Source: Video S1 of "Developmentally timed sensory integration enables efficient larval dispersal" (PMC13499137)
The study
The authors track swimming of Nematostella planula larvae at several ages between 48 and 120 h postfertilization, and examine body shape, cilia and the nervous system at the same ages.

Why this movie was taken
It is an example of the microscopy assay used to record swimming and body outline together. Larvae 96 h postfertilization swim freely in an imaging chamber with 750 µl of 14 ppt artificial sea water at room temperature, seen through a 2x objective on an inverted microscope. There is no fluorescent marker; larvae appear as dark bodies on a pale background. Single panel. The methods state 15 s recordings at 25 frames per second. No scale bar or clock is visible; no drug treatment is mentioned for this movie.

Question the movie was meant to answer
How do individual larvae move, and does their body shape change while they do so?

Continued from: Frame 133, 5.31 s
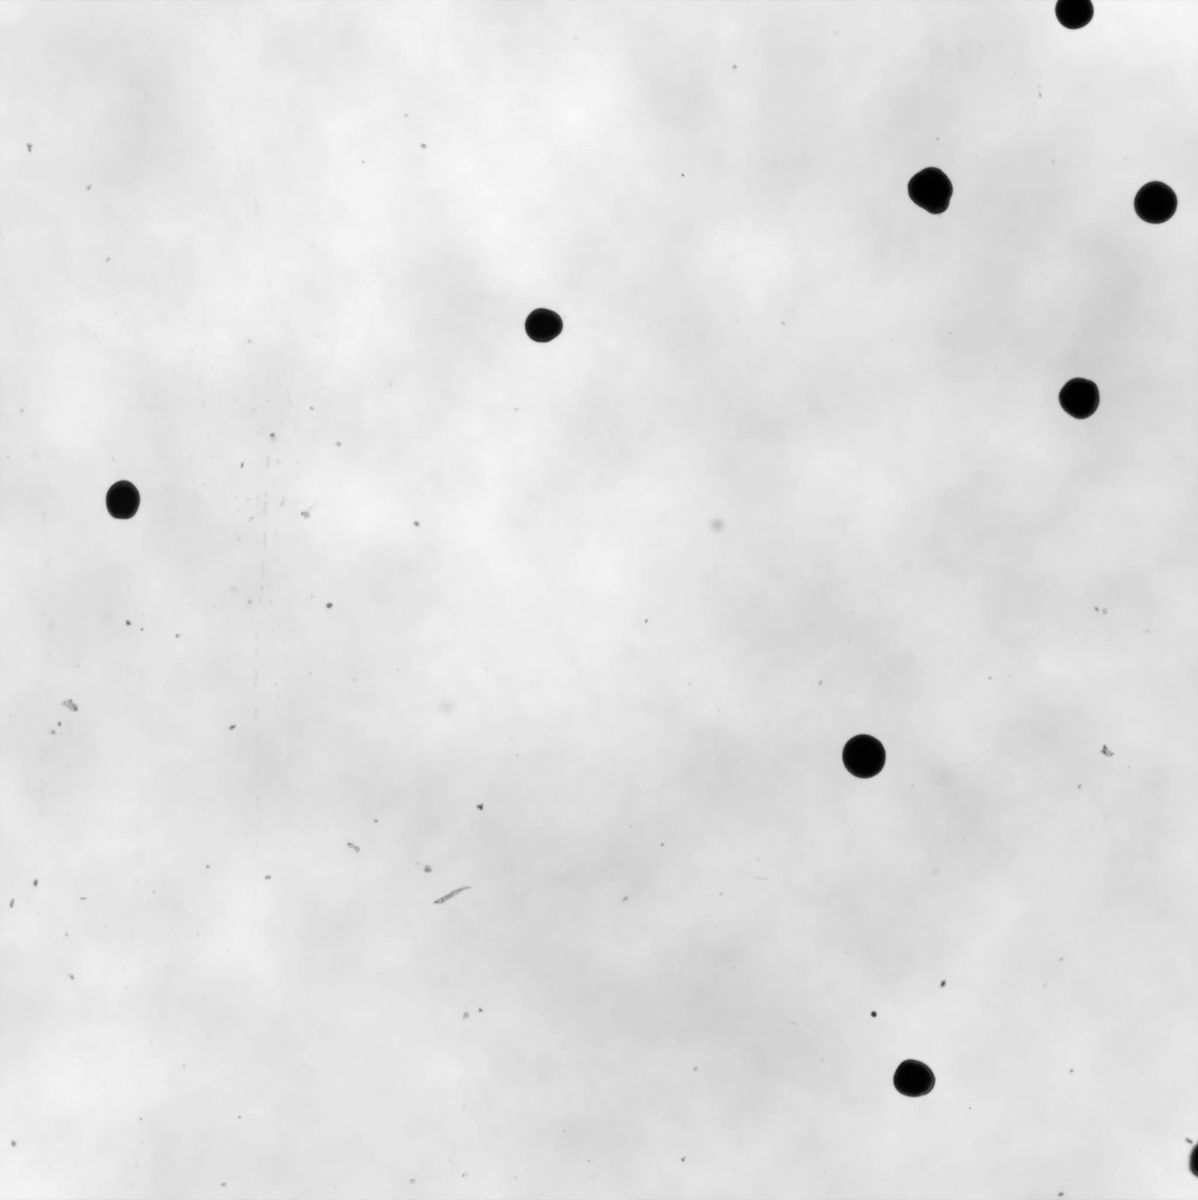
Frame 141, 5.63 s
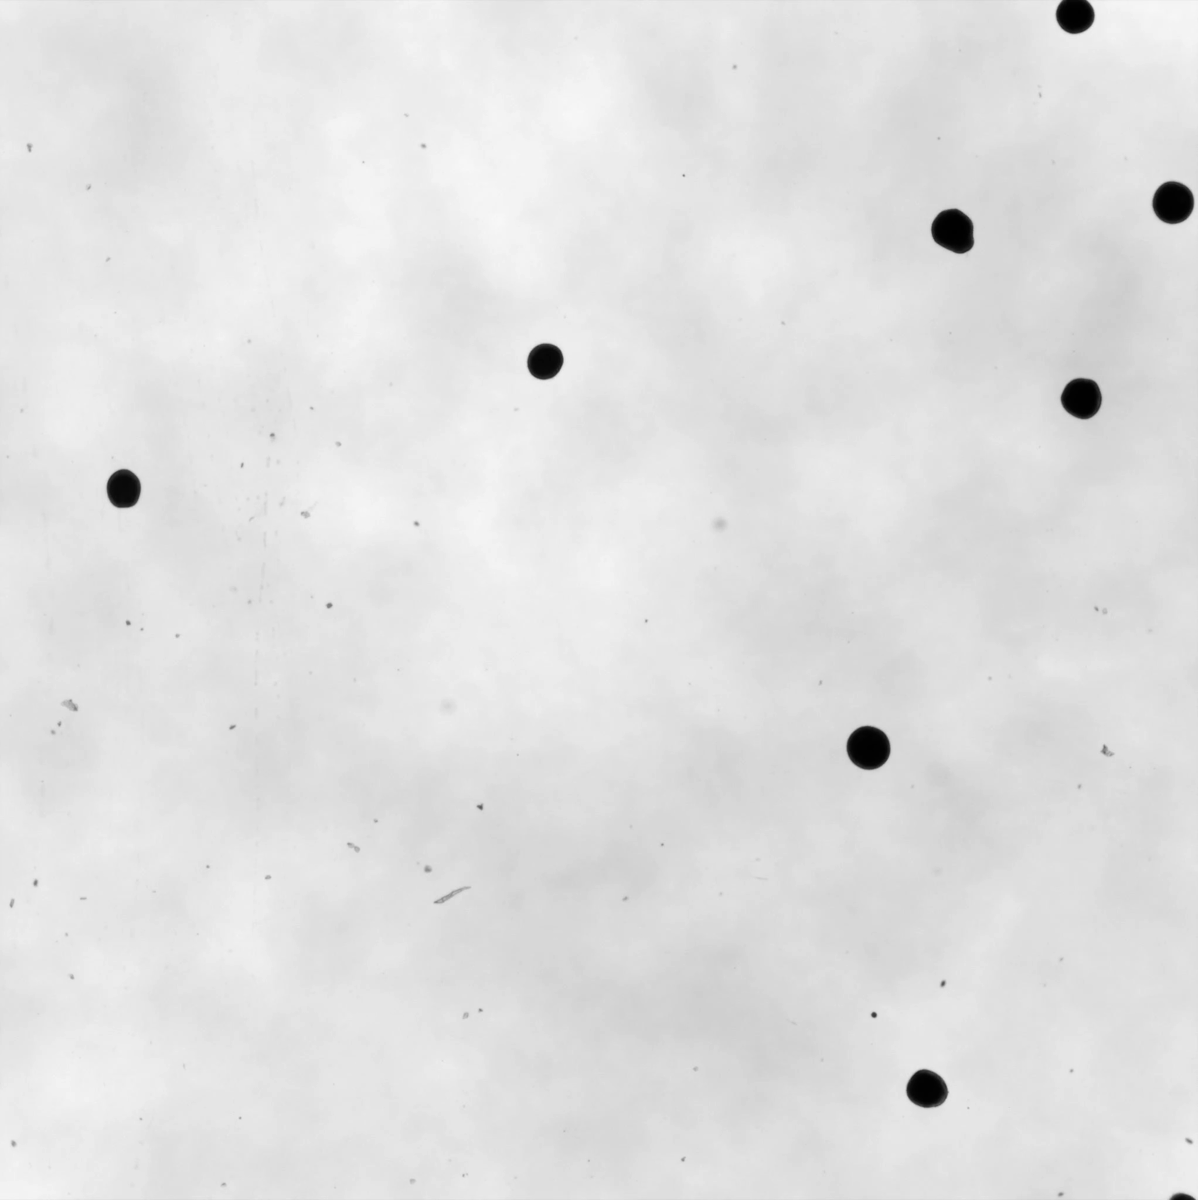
The fastest larva dips in speed around the bend of its loop. It slows from about 3.6 to 2.6 body lengths per second as its heading swings through nearly 50 degrees, while its silhouette stays faintly oval. The dip comes only about 1 s after the last near-stop, well inside the 1.7 s rhythm, and the body does not round as it did at the near-stops, so this is probably the side of a helical turn rather than the next stop.

The irregular larva keeps about 3 body lengths per second, while the knob on its leading side becomes more sharply set off by a notch. Axial rotation could bring the knob into profile, but local contraction is not excluded; either way, thrust does not visibly falter.

Two larvae that stay nearly circular move at roughly 0.7 and 1.3 body lengths per second, so roundness alone does not mark a pause. The climber and lowest larva cruise at about 1 and 1.2, and one larva still only creeps. No larva clearly elongates.

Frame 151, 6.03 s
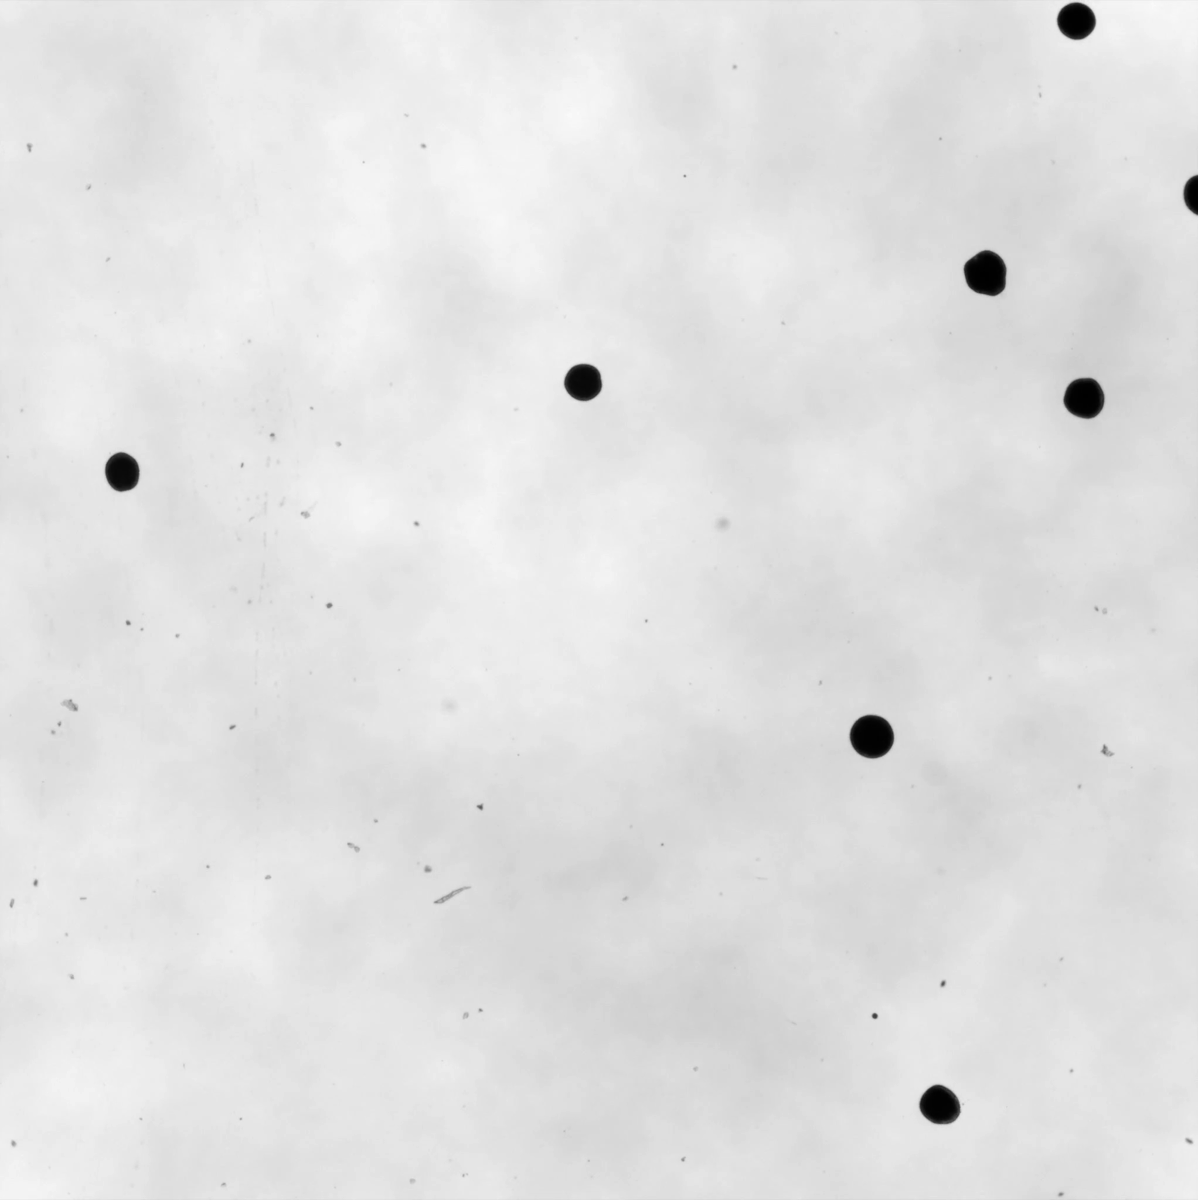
The fastest larva finishes the fast side of its loop and begins the next slowdown. It quickens from about 2.6 to 3.2 body lengths per second, then eases to 2.3 while its heading swings about 50 degrees in a smooth arc. Its silhouette goes from faintly oval to circular over the same interval, as expected if its axis tilts toward or away from the viewer. The earlier stops place the next one near 6.3 s.

The irregular larva eases from about 3 to 2.6 body lengths per second while its knob and notch soften into blunt corners. It showed the same softened profile about 2 s earlier. The repeat fits axial rotation, though a local contraction relaxing would look similar.

The lowest larva keeps its long axis about 20 degrees off its path at about 1.2 body lengths per second, and the climber continues at about 1.1. One larva still creeps no faster than the particles, and none clearly elongates.

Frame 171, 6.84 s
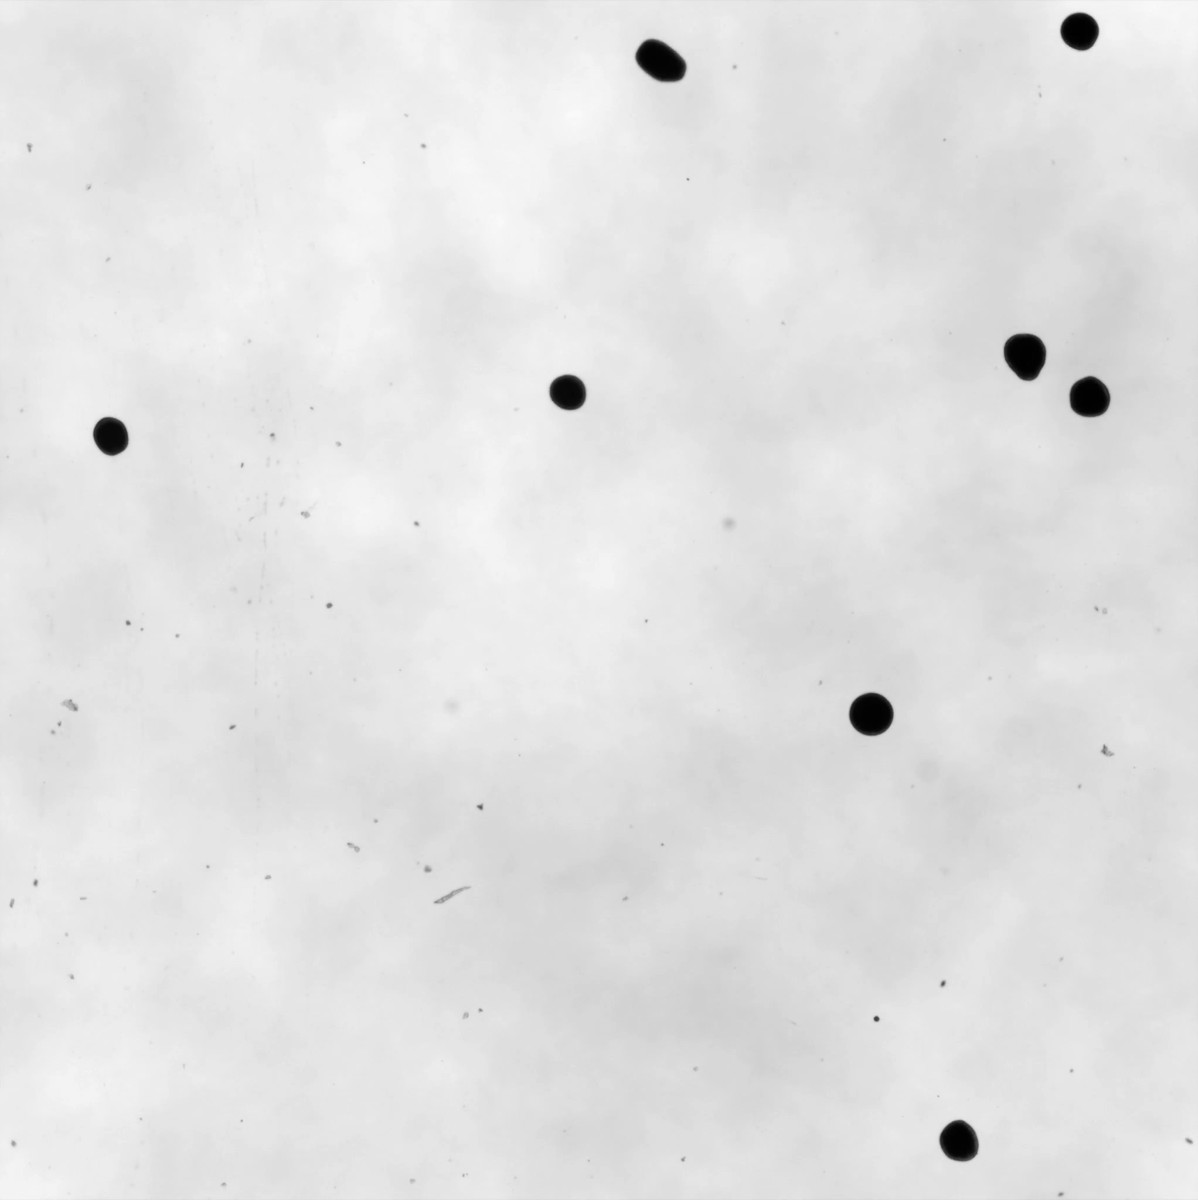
The fastest larva makes its next reversal. It slows to a near-stop at about 6.4 s, then swims back the other way at roughly 3 body lengths per second. This stop comes about 1.7 s after the last, so the rhythm holds. Its silhouette is round at the stop and faintly oval, broad across its path, once fast. This again fits a helix seen in projection, with rhythmic ciliary slowing still possible.

A newly entered larva is the first clearly elongated one, about 1.5 times longer than wide. It swims along its long axis at about 3.5 of its longer body lengths per second, and the axis swings with its curving path, as expected of ciliary steering. Its length holds while in full view, so it shows variation between larvae rather than elongation in progress.

The irregular larva's knob returns at its leading end while speed stays between about 2.3 and 2.7 body lengths per second. The profile repeats that of about 1.9 s earlier, which favours axial rotation, though repeated contraction remains possible. It nears the slowest larva without visibly swerving.

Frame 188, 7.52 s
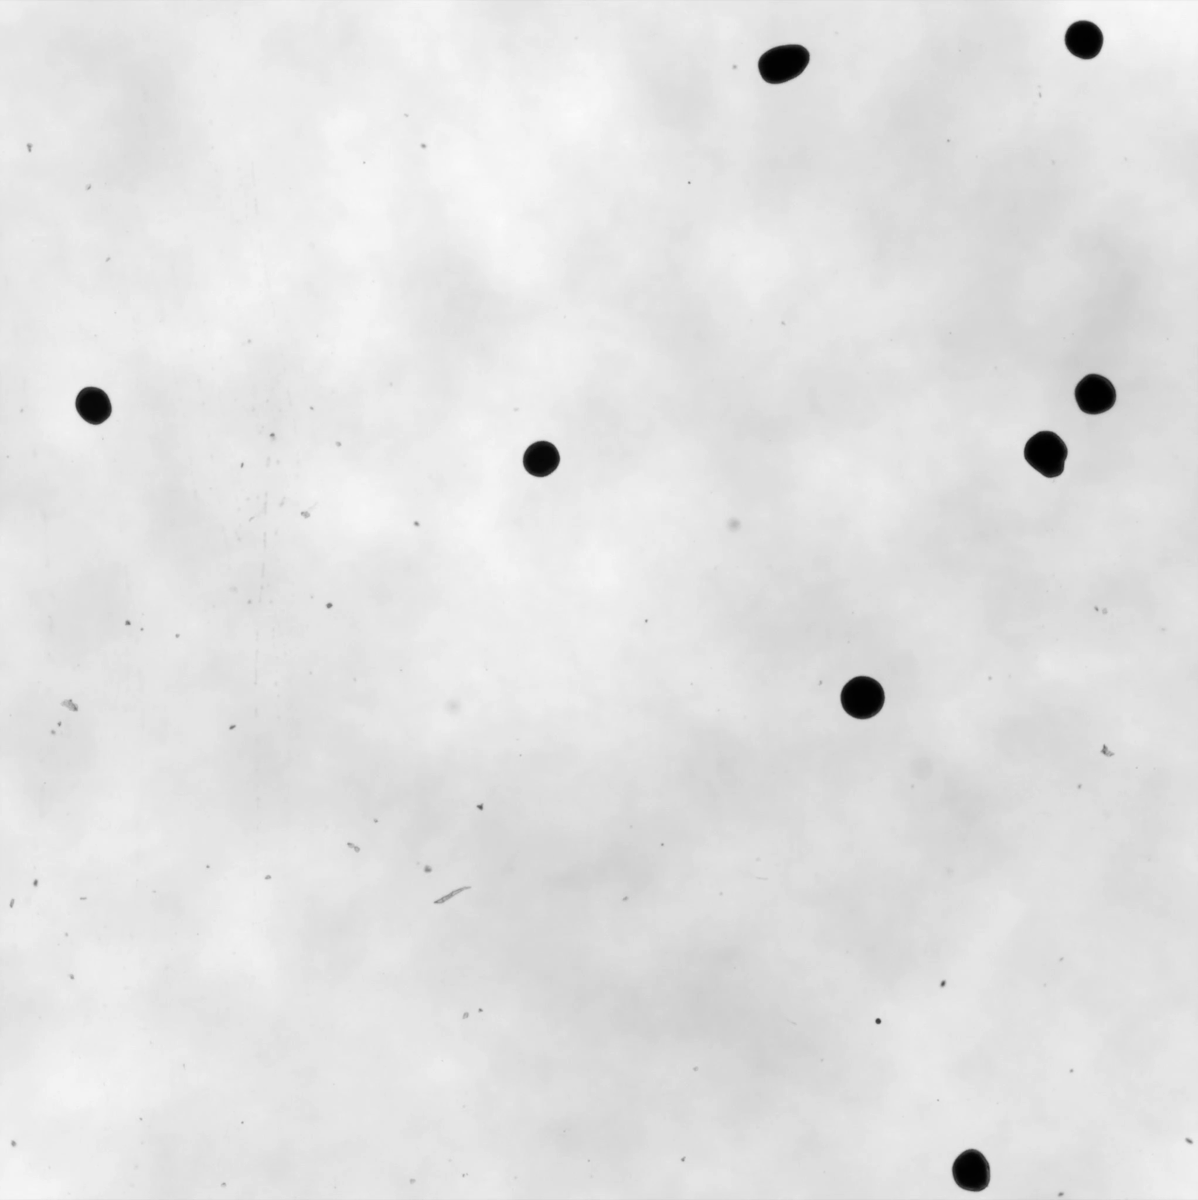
The elongated larva keeps its shape while it turns, so ciliary thrust is probably steering the whole body rather than a contraction bending it. It holds about 3.5 of its body lengths per second along an arc, its long axis swinging some 50-60 degrees with its heading and its length about 1.5 times its width throughout.

The irregular larva passes the slowest one at about 3 body lengths per second, with a gap near half a body width, and neither visibly swerves. The slow larva speeds up only slightly, from about 0.15 to 0.2 body lengths per second, as its neighbour passes. Weak flow from the neighbour's cilia could do this, but there is no sign of escape. The knob stays at the leading end, swinging from side to side by 10-15 degrees as the notches beside it change, which fits a fixed feature on a rotating body, though contraction is not excluded.

The fastest larva turns through roughly 90 degrees, dipping from nearly 4 to about 2.6 body lengths per second and recovering to about 3 while its silhouette stays faintly oval. If its rhythm holds, the next near-stop should come around 8 s.

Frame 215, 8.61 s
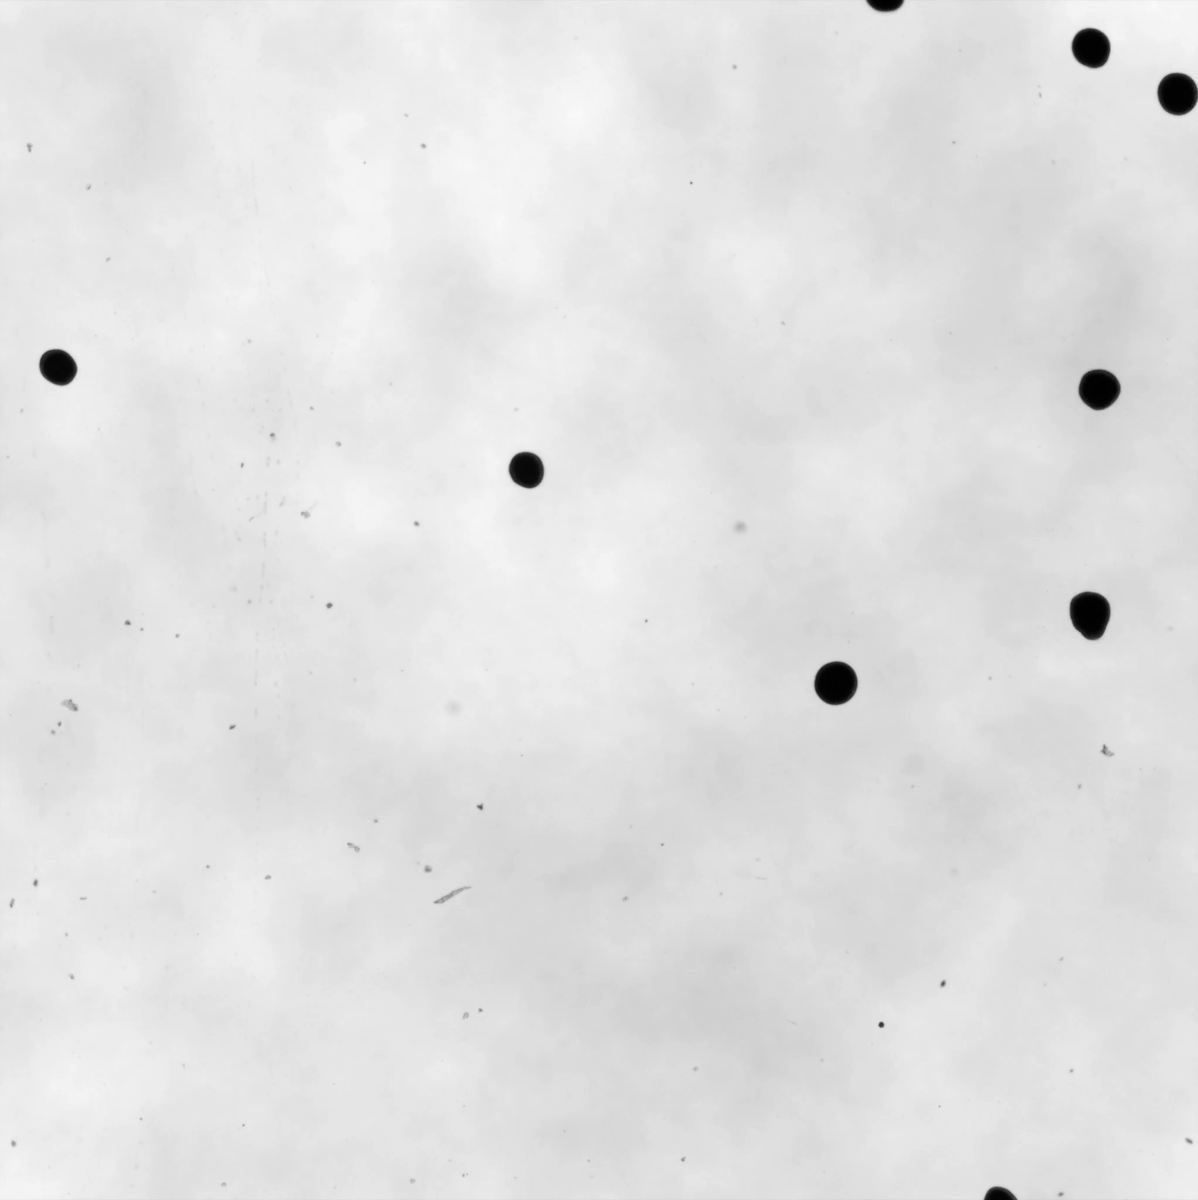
The fastest larva makes its next near-stop at about 8.0 s, close to where the earlier rhythm placed it. It slows from about 3 to 0.5 body lengths per second, turns back on itself within about 0.3 s, and regains about 3.6. With four near-stops in a row about 1.7 s apart, random pausing is now unlikely. It goes from nearly round to faintly oval, broad across its path, which favours helical swimming, though rhythmic ciliary slowing is not excluded.

The irregular larva bends gently at a steady 3.2-3.5 body lengths per second, its knob still leading as the shoulders change. Its profile has been repeating about every 1.9 s. A lumpy body spinning once in that time would give this repeat at such steady thrust; repeated contraction remains possible.

The elongated larva's outline shortens from about 1.5 to 1.4 times its width as it slows, before the field edge cuts it off. Tilting out of the plane would reduce both length and speed in view, but true shortening is not excluded. The lowest larva slides mostly below the field edge. A nearly round larva enters at about 1.3 body lengths per second; the climber continues along its long axis at about 1.3.

